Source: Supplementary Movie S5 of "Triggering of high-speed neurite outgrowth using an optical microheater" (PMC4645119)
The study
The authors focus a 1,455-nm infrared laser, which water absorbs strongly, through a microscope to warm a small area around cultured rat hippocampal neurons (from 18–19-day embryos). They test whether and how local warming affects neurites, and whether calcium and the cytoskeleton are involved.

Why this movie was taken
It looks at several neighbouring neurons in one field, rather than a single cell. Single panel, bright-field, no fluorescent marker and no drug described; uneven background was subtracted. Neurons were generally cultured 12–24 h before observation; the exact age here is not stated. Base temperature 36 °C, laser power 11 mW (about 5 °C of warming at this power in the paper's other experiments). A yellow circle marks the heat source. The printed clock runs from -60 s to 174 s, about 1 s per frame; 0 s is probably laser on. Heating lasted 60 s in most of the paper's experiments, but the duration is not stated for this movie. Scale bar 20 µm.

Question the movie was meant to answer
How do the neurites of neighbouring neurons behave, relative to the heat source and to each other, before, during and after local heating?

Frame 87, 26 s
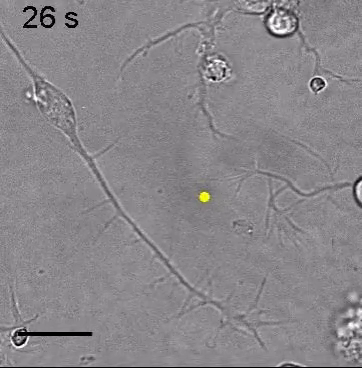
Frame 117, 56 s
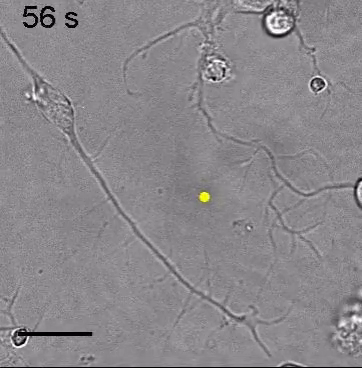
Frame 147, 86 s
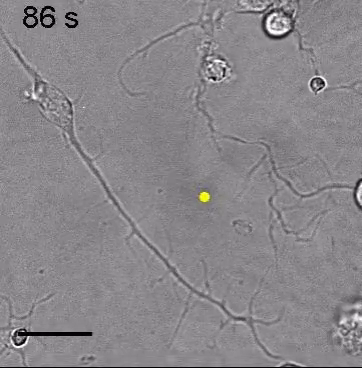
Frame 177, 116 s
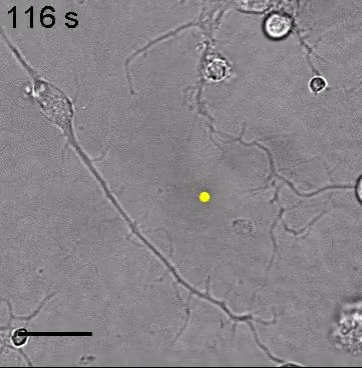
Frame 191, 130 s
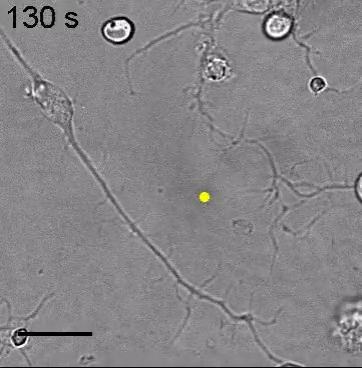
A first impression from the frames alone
Most processes that curve during heating bend to the same hand. Viewed from soma to tip, the upper neuron's leftward neurite bends left and then hooks further left. Its descending neurite bends left before joining the neighbour. The forked neighbour's prongs, the bipolar growth cone's right-hand branch and its proximal side filopodium also curl left as displayed. Because these processes start in different compass directions, one uniform flow or drift would not easily give the same hand. Intrinsic rotation of growth-cone filopodia and biased neurite turning have been reported in hippocampal neurons. Warming might expose this bias by speeding motors. The true hand is unknown because the optics may mirror the image. The forked neighbour's upper branch swings the other way, so the sample is small and mixed.

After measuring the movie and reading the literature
Warmed nerve-cell processes mostly curl the same way
While nerve cells were warmed by a laser spot, 16 of the 20 clearly curved processes in this movie bent to the same side as displayed, regardless of which side the heat was on, but too few cells were filmed to rule out chance or to say that the warming caused it.

Embryonic rat hippocampal neurons lengthen their processes within a minute when a laser spot warms them. The first reader saw that most bent processes curl to the same side. In this movie that holds: traced from base to tip while heated, 16 curve left as displayed, 4 right and 7 are nearly straight. The upper cell's leftward neurite turns 129 degrees left, the side filopodium 88 and the growth-cone branch 71 at frame 135. An automatic measure agrees (139 left, 46 right branch-frames), synthetic arcs show no tracer bias, and the field does not drift. The fork's prongs are mixed, the side filopodium is only sometimes curled, and three upward filopodia bend right.

What is lacking comes first. Counted by cell, 10 of 13 lean left (p=0.09), and the automatic cell means give p=0.38, so chance is a serious rival. Tracing was not blind and image orientation is unknown.

The hand does not follow the heat source: with the source on the left, 16 turn left and 7 right; with it on the right, 15 and 4. Some single neurites do bend toward the spot, and the descending neurite bends where it meets its neighbour. A partial compass effect remains possible, because processes starting upward are 3 left and 4 right.

Of five other movies, S3 repeats the bias by both methods. S2, S6 and S7 lean left by hand only; automatic counts are 30/21, 52/45 and 8/27, the last two spoiled by cell halos. S8 is opposite, 1 left and 3 right.

Does warming cause it? Undecided. Curved processes were already 15 left and 5 right before heating. Length-matched hand traces show no change, whereas automatic per-length curvature rises in 5 of 6 cells, once only trivially; after heating the bias falls in this movie but rises in S2 and S3.

The paper measures direction relative to heat and folds the angle to 0-180 degrees, which removes left and right (Fig. 1). Supplementary Figs S4 and S1 and Fig. 2 show these fields without comment on handedness. Clockwise growth of hippocampal neurites on flat substrates is published. On an inverted microscope, displayed left could be that clockwise turn, but this is inference. I judge it a possible, modest instance of a known handedness in a new setting. Motors, myosin V and formins were not tested.

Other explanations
1) Chance in few cells and repeated frames (35%). For: cell-level tests, S8 opposite, unblinded tracing. Against: main movie and S3 by two methods. 2) A shared compass direction, flow or drift (about 10%). For: frame 135 processes starting E, W or S are 13L/0R but those starting N are 3L/4R; tips weakly favour lower right, resultant 0.26. Against: no drift; westward processes bend down while eastward ones bend up (a check sectors, a check traces). 3) Turning toward heat (about 5% as whole cause). For: the upper leftward hook, S2 branches and two S6 neurites bend toward the source, and the paper reports 75 of 116 neurites elongating toward it. Against: tips point closer to the source than bases in only 10 of 23, and the side of the source does not predict the hand. 4) Contact or adhesion (about 5% as whole cause, likely for single cases): the descending neurite bends as it joins the neighbour.

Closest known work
PMC5736583 (opened): hippocampal neurites grow clockwise on 2D substrates, attributed to right-screw filopodial rotation; signed curvature is measured there. Same: cell type, flat culture, handed curvature. Differs: re-aggregates on laminin over 48 h, no heating. Left as new: only that one hand also predominates within a minute of local warming in these movies. It cites Tamada 2010 and Heacock and Agranoff 1977, neither opened (a guessed id failed). PMC4962095 (opened): shallow temperature gradients repel cortical axons over 15-30 min; cue-set, not handed. PMC4645119 (source, opened): heat-driven outgrowth, no handedness. One search on temperature and chirality found nothing relevant.

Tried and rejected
Drift and splices; turning toward the source as the general cause; tracer bias. My earlier statement that heating mainly acts through length was tested and dropped as undecided. Automatic results in S6/S7 (52/45, 8/27) are reported but discounted because overlays follow cell halos. S8's flow-only panel was viewed but not traced; its processes are too short. A folder 'other1' was in the sandbox, not opened by me and not used. The end of heating in S2/S3 was set from sheets (mark on at 119 s, off at 149 s), so heated/after boundaries there are approximate.

